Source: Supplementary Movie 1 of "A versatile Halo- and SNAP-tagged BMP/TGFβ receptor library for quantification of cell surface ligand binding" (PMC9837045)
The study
The authors fuse BMP, Activin and TGFβ receptors to Halo or SNAP tags on their extracellular (N-terminal) end, express them in cultured cells, and use fluorescently labelled ligands to measure ligand binding to each receptor at the cell surface.

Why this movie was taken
It is the live-cell companion to measurements on fixed cells. COS-7 cells transiently express ACVR2B-Halo, a type II receptor. The receptor was stained beforehand with a cell-impermeable Halo dye, CA-Alexa488 (green), for 30 min at 37 °C; cells were then washed and kept on ice until imaging. Activin A labelled with Cy5 (magenta) was added at 2 nM. The colours are not labelled in the frames but follow the paper's other images. Single two-colour confocal view at 37 °C, one frame every 2 s for 2 min (60 frames). The exact moment of ligand addition relative to the first frame is not stated. No clock or scale bar is printed.

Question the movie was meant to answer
Does the labelled ligand signal on receptor-expressing cells change after ligand is added, and if so, when and where?

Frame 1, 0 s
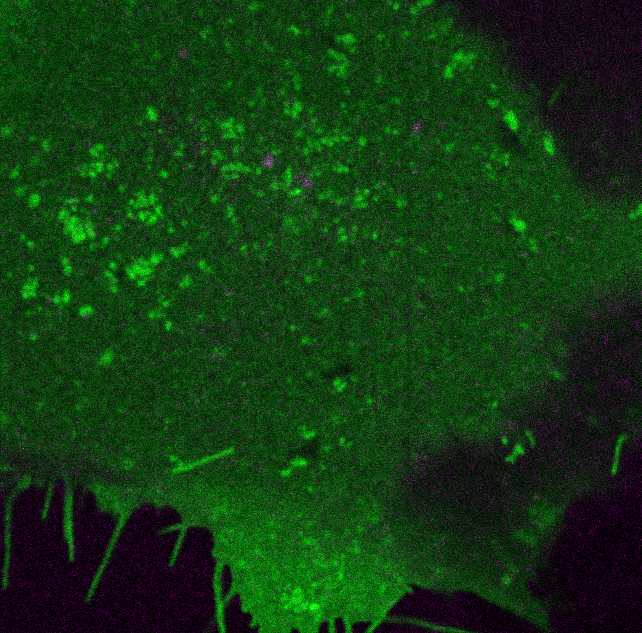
This COS-7 cell displays ACVR2B-Halo, a type II receptor whose extracellular domain captures activin A. The ligand is a dimer that can engage two type II receptors. From other work, the complex then recruits and phosphorylates a type I receptor, mainly ALK4, which activates SMAD2/3. The movie probes only the first step, arrival of Cy5-activin A at surface receptor.

Because the Halo dye cannot cross the membrane, it marks receptors that were exposed during staining. ACVR2B spreads diffusely over the cell body and along the thin filopodia at the margin, so the receptor is available across the plasma membrane. It looks denser in the thin lamella, probably because upper and lower membranes share the optical section there. The bright receptor clusters, gathered mostly over the cell body, could be surface patches or folds, or endosomes that took up labelled receptor during the 30 min at 37 °C; one frame cannot separate these.

Ligand has not visibly accumulated on the receptor: the filopodia and lamella lack clear Cy5 signal. The few faint Cy5 spots over the cell body mostly do not match ACVR2B clusters and may be autofluorescent vesicles or early ligand. The sparse extracellular Cy5 speckle could be detector noise or free ligand. The cell therefore appears receptor-loaded but essentially unoccupied at this detection level.

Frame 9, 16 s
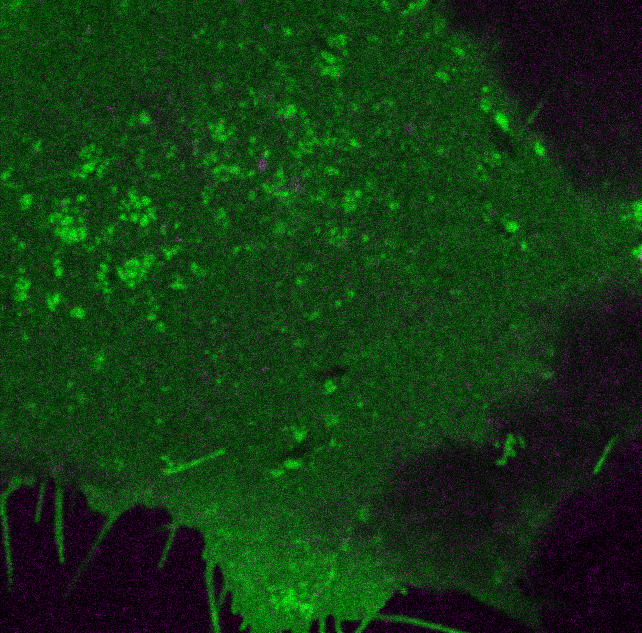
Activin A still has not visibly loaded onto ACVR2B: after 16 s, receptor-rich lamella and filopodia show no sustained Cy5 rise. Either ligand has not reached this cell, or too few receptors are occupied to detect. At 2 nM, the association rates measured for activin A on the close relative ACVR2A, about 0.6-2 × 10⁶ M⁻¹s⁻¹ (PMC9234707), would fill only about 2-7% of sites in 16 s, so a lag does not imply incompetent receptors.

The faint central Cy5 spots keep their places relative to the cell, which makes them cell-associated material, probably autofluorescent vesicles, rather than free ligand or noise. Most ACVR2B clusters also hold their arrangement, with only small local rearrangements. That argues against rapid long-range transport for most of them, but fits both surface patches and slow or tethered endosomes.

ACVR2B signal fades in the lamella, around the dark zone and along one filopodium. As the whole cell also shifts, these membranes are probably leaving the optical section, so receptor loss or filopodial retraction need not be involved.

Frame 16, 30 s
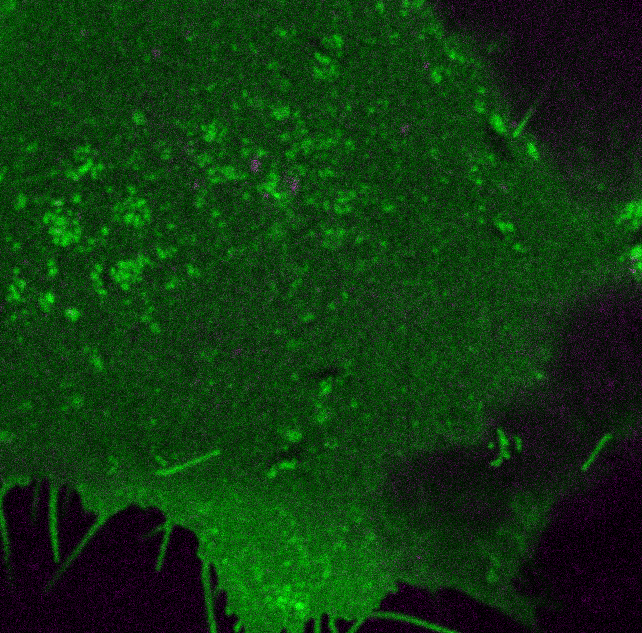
By 30 s, activin A still shows no sustained accumulation on ACVR2B: the filopodia and lamella, where receptor stands out against little background, remain without clear Cy5 signal. If 2 nM ligand had surrounded the cell from the first frame, association at about 10⁷ M⁻¹s⁻¹ would have filled nearly half of accessible sites by now, but 10⁶ would have filled only about 6%. The delay therefore probably reflects late arrival or mixing, slower binding, or occupancy below detection. The central Cy5 spots stay in register with the cell, still favouring pre-existing vesicles. Faint Cy5 beside a receptor-rich cluster at the right-hand cell edge is too weak and isolated to call binding.

ACVR2B signal recovers in the lamella and in thin filopodia, supporting the earlier focus-shift explanation over receptor loss. Most clusters keep their arrangement, while the isolated branched structure in the dark zone changes shape, probably a flexing membrane protrusion crossing the optical section.

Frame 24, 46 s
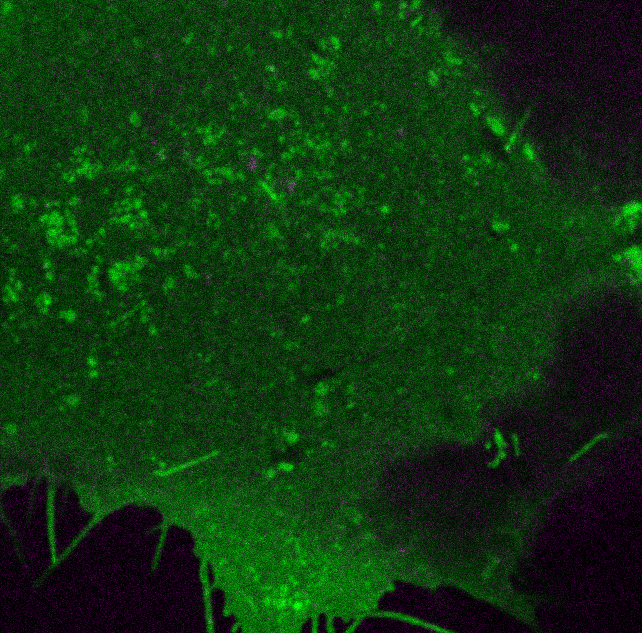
Activin A occupancy of ACVR2B remains undetectable at 46 s: receptor-rich lamella and filopodia gain no sustained Cy5. The faint Cy5 spot beside the right-hand edge cluster keeps its place and slowly dims rather than growing, so, like the central spots, it is probably pre-existing material and not accumulating ligand. Had 2 nM ligand been present from the first frame, a 10⁷ M⁻¹s⁻¹ on-rate would predict about 60% occupancy, but 10⁶ only about 9%; late arrival, slow binding or weak detection thus remain possible.

Meanwhile, an ACVR2B-positive rod travels across the cell body. It appears at about 34 s, slides lengthwise toward the perinuclear-looking clusters, and by 46 s has moved more than its own length while staying straight. Movement along its own axis suggests a tubular endosome carrying internalised receptor; in other cells, dynein and kinesin pull endosomes along microtubules (PMC9845747). A tilted surface protrusion crossing the optical section could look similar, but the rest of the cell shows no matching focus sweep. The isolated rod beyond the dark zone and some marginal filopodia instead tilt in place, as flexing protrusions would. Because Cy5 did not rise first, this motion offers no evidence of a ligand response.

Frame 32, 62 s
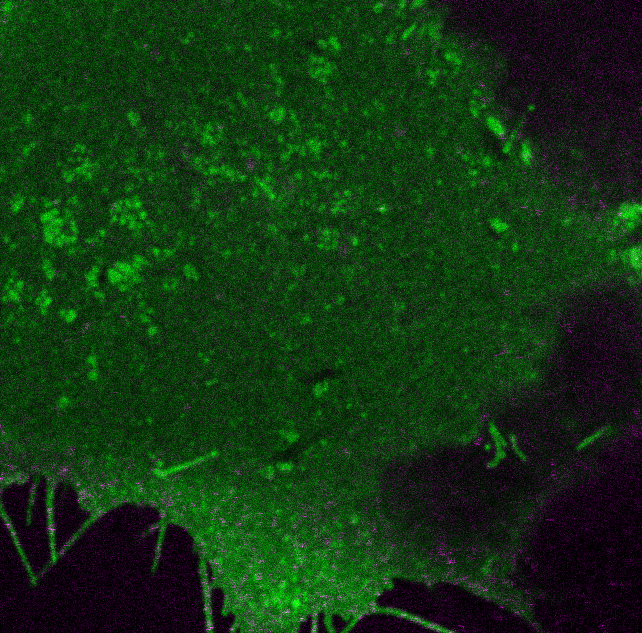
Activin A is now beginning to load onto ACVR2B at the cell margin. Sparse Cy5 specks appear on the lamella at about 54-56 s, and by 60-62 s they pepper the lamella and dot the filopodia. The cell-free gaps between filopodia stay dark, so this is membrane-associated ligand rather than free ligand in the medium, although this view has no receptor-negative control for nonspecific sticking.

A flat baseline followed by a rise within seconds points to late ligand arrival. Slow binding from the first frame would have risen steadily, so that explanation weakens.

The right-hand margin and the edges of the dark zone also gain specks by 62 s, while the cell body stays nearly free of them. Thin margins are probably favoured because exposed membrane lies in focus there, whereas ligand may reach membrane against the glass later. The bright ACVR2B clusters gain no clear Cy5, which argues against bleed-through and fits internalised or poorly accessible receptor, though it is still early.

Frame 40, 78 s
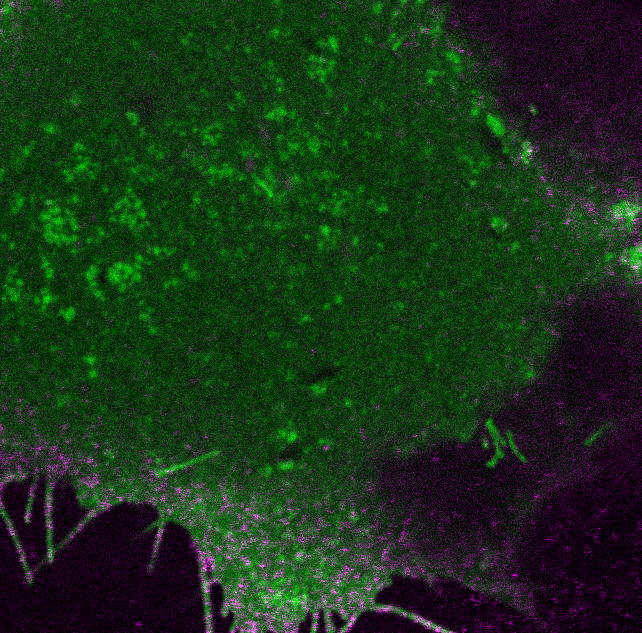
Activin A is still filling ACVR2B from the cell's edges. Cy5 rises on the lamella, filopodia and right-hand margin with no clear plateau by 78 s, so occupancy is probably still far from equilibrium. Receptor clusters at the right-hand edge gain Cy5 from about 68 s, so these at least contain ligand-accessible membrane, whereas clusters over the cell body gain none above their surroundings.

Cy5 falls off from the lamella toward the cell body although ACVR2B is present throughout: membrane nearest the free margin began loading at about 60 s, membrane further in only at about 68 s. If the optical section lies near the glass, ligand must diffuse into the narrow cleft beneath the cell, where receptors capture it along the way. The rod just inside the lamella gains Cy5 at its outer end by 76-78 s but little at its inner end, and the rods in the dark zone stay largely Cy5-free. Loading this late fits shielded ventral protrusions, though internal tubules remain possible for those still without ligand.

From about 64-70 s Cy5 also rises beyond the receptor-rich cell, including over an area with no detectable ACVR2B, while the cell-free gaps stay dark. Neighbours' own receptors or nonspecific sticking to cells may contribute, so not all signal need be ACVR2B-bound.

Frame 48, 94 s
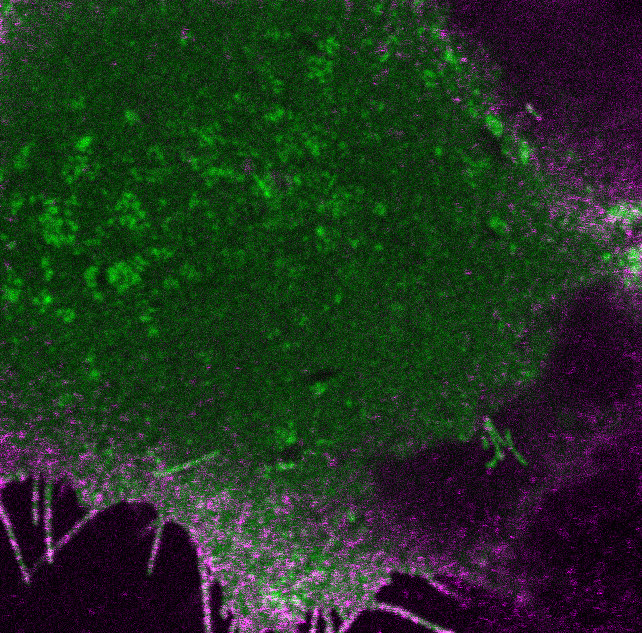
Activin A keeps loading onto ACVR2B from the margins inward. By 94 s, Cy5 is stronger on the filopodia and lamella, and specks reach further under the cell from the left and right margins, with no plateau yet; deeper membrane that had been dark starts to load at about 82 s. The gaps between filopodia stay dark, so free 2 nM ligand remains below detection and the signal reports ligand concentrated on membrane. The inward gradient still fits capture by edge receptors slowing delivery beneath the cell.

The branched structure in the dark zone gains Cy5 at its end nearest the cell body from about 84 s. The separate rod also gains some before fading from view by 92 s, probably out of focus. These rods therefore probably carry surface membrane that ligand reaches late.

ACVR2B meanwhile dims in the dark zone and its outer flank, by about a third since 62 s, while the lamella loses only about a tenth. The thin margin there is probably withdrawing or leaving the section, so Cy5 rising in the same place may lie partly on a neighbouring cell.

Central receptor clusters remain Cy5-poor, still consistent with endosomes or shielded patches. Cy5 also rises on receptor-poor areas beyond the cell, so endogenous receptors or nonspecific sticking may contribute.

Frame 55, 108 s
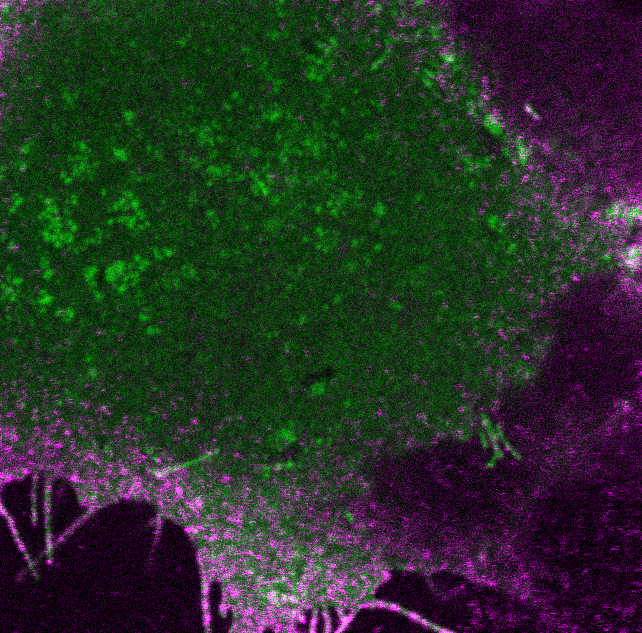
Activin A is still loading onto ACVR2B and moving inward from the cell's edges, with no plateau by 108 s. Cy5 thickens on the lamella, and its specks spread further toward the cell body and in from the right-hand margin, where the receptor clusters also brighten.

The rod just inside the lamella shows the gradient on a single structure: Cy5 climbs steeply at the end nearest the margin, while the inner end carries only about 40% as much. Receptor lines the whole rod, so ligand supply, not receptor supply, probably limits loading here. This fits a shielded protrusion beneath the cell, although ligand-bound receptors diffusing inward along the membrane could contribute.

A second ACVR2B-positive rod crosses the cell body at about 100-104 s, sliding lengthwise along the path the first one took at 34-46 s, about twice as fast. Reuse of one track strengthens the tubular-endosome reading, and it carries no detectable Cy5, so it shows no sign of transporting new ligand.

One marginal filopodium loses about half its ACVR2B signal by 104 s while keeping most of its Cy5; it is probably leaving focus, since its neighbours persist. Central clusters remain Cy5-poor, so there is still no visible sign of ligand reaching them. Cy5 on receptor-poor neighbours also persists, so specificity remains unproven.

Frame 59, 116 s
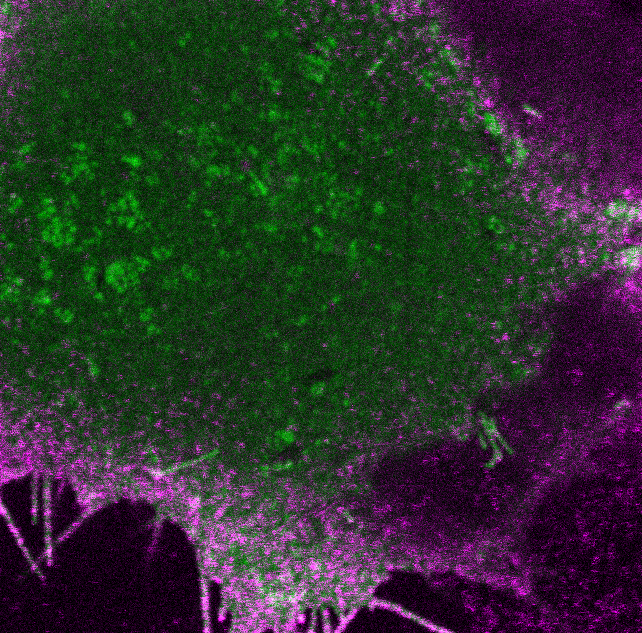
Activin A is still loading onto ACVR2B from the margins inward, with no clear plateau about a minute after Cy5 first rose. Cy5 thickens on the lamella and right-hand margin while ACVR2B there stays within about a tenth of its earlier level, so the changing ratio mainly reports ligand gain. Because supply beneath the cell still seems limiting, this rise cannot be read directly as a binding rate.

Inside the lamella, the rod's inner end remains receptor-rich with much less Cy5 than its outer end. A short rod just beyond the upper right margin keeps the Cy5 it gained from about 80-92 s, and the branched structure carries some too, supporting ligand-accessible surface membrane reached late. Central clusters remain Cy5-poor, so no ligand-driven uptake into them is visible.

ACVR2B in the dark zone is now less than half its early level although Cy5 keeps rising there, so this area cannot be read as simple receptor loading; the margin may have withdrawn or left the section over a neighbour. The fading marginal filopodium keeps Cy5 with little ACVR2B, and a similar faint process shows nearby. Out-of-focus membrane seen through a thicker Cy5 section could explain this. An area with no detectable ACVR2B has gained about a fifth as much Cy5 as the lamella, leaving specificity unresolved.

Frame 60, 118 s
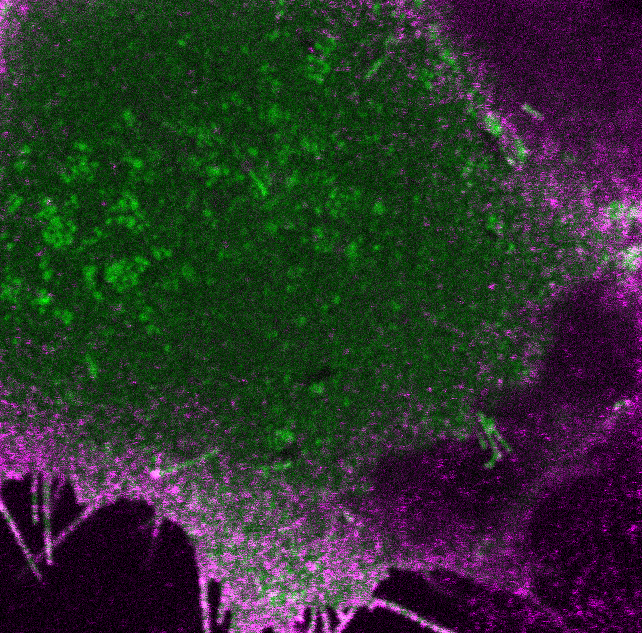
Over the last 2 s, activin A loading does not visibly advance. Cy5 remains high on the lamella and filopodia, falls off toward the cell body and is sparse on the central ACVR2B clusters. Small intensity differences at the right-hand margin are within frame-to-frame flicker and slight refocusing, so they suggest neither saturation nor ligand loss. The rod inside the lamella still carries Cy5 mainly at its outer end, while receptor lines its whole length.

The movie therefore ends with ligand distribution still uneven, about a minute after Cy5 first rose at the margins. The flat start followed by edge-first loading is best explained by late ligand arrival, then capture by exposed receptors that probably slows supply beneath the cell. Equilibrium occupancy, and so affinity, cannot be read from this rise. The Cy5-poor central clusters could be endosomes or shielded surface patches. Cy5 on receptor-poor neighbours means endogenous receptors or nonspecific sticking may still contribute.

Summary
ACVR2B-Halo displays its ligand-binding domain outside this COS-7 cell, and the movie follows Cy5-activin A reaching it. From other work, the bound complex then recruits a type I receptor and activates SMAD2/3; neither step is visible here. From 0 to about 46 s, receptor covered the lamella, filopodia and cell body, but Cy5 did not accumulate. Faint central Cy5 spots were present from the start and were probably autofluorescent vesicles. Ligand first appeared on the lamella at about 54-56 s and was clear there and on filopodia by 60-62 s. It then rose at the margins and spread inward, starting near 60 s beside the free edge but only at about 82-102 s in the deepest membrane it reached, without a clear plateau by 118 s. Receptor in the lamella fell only about a tenth, so the rise there mainly reports ligand gain. The flat start probably reflects late ligand arrival. The inward gradient suggests that edge receptors capture ligand diffusing beneath the cell. Most central receptor clusters stayed Cy5-poor.

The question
Yes, ligand signal rises on the receptor-expressing cell. The 0 and 30 s frames show receptor without accumulated ligand; Cy5 appears at about 54-56 s, is established by 60-62 s, and is stronger at 78, 108 and 118 s. It loads the lamella, filopodia and right-hand margin first, then moves inward, leaving the cell centre sparse. The movie answers clearly when and where signal changes in this optical section. It answers only partly whether this is ACVR2B binding: receptor-poor areas also gain Cy5, and there is no competition control. With addition time unstated and one cell shown, the true delay and binding rate cannot be read. A minute without plateau is expected anyway: at 2 nM, rates measured for the relative ACVR2A (PMC9234707) would fill less than a quarter of sites.

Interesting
First, ligand loads inward from the edges, even along the single rod inside the lamella, whose outer end gains Cy5 by 76-84 s and stays well ahead of its inner end. The pattern is clear; its cause, receptor capture in a narrow ventral cleft, is probable. Lateral movement of bound receptors could contribute. Z-stacks comparing dorsal and ventral membrane, varied ligand dose and receptor level, and FRAP of the receptor would separate these.

Second, two straight ACVR2B rods slide lengthwise along the same path over the cell body, at 34-46 s and 100-104 s, without detectable Cy5. They are probably tubular endosomes on one track, which would mean some labelled receptor is already internal. Central ACVR2B clusters also stay Cy5-poor while right-hand edge clusters load from about 68 s; these could be endosomes filled during staining or ventral patches not yet reached. Longer imaging, endosome and microtubule markers, and a removable surface label would distinguish them.

Third, receptor-poor areas beyond the cell gain Cy5 from about 64-70 s, one with no detectable ACVR2B reaching about a fifth of the lamella's gain, while cell-free gaps stay dark. The gain is fairly certain, but its source is not: endogenous receptors, sticking to cells or matrix, or tagged receptor below detection could each explain it; the dark gaps make general sticking to glass less likely. Untransfected cells, excess unlabelled activin A and follistatin-blocked ligand would test this.

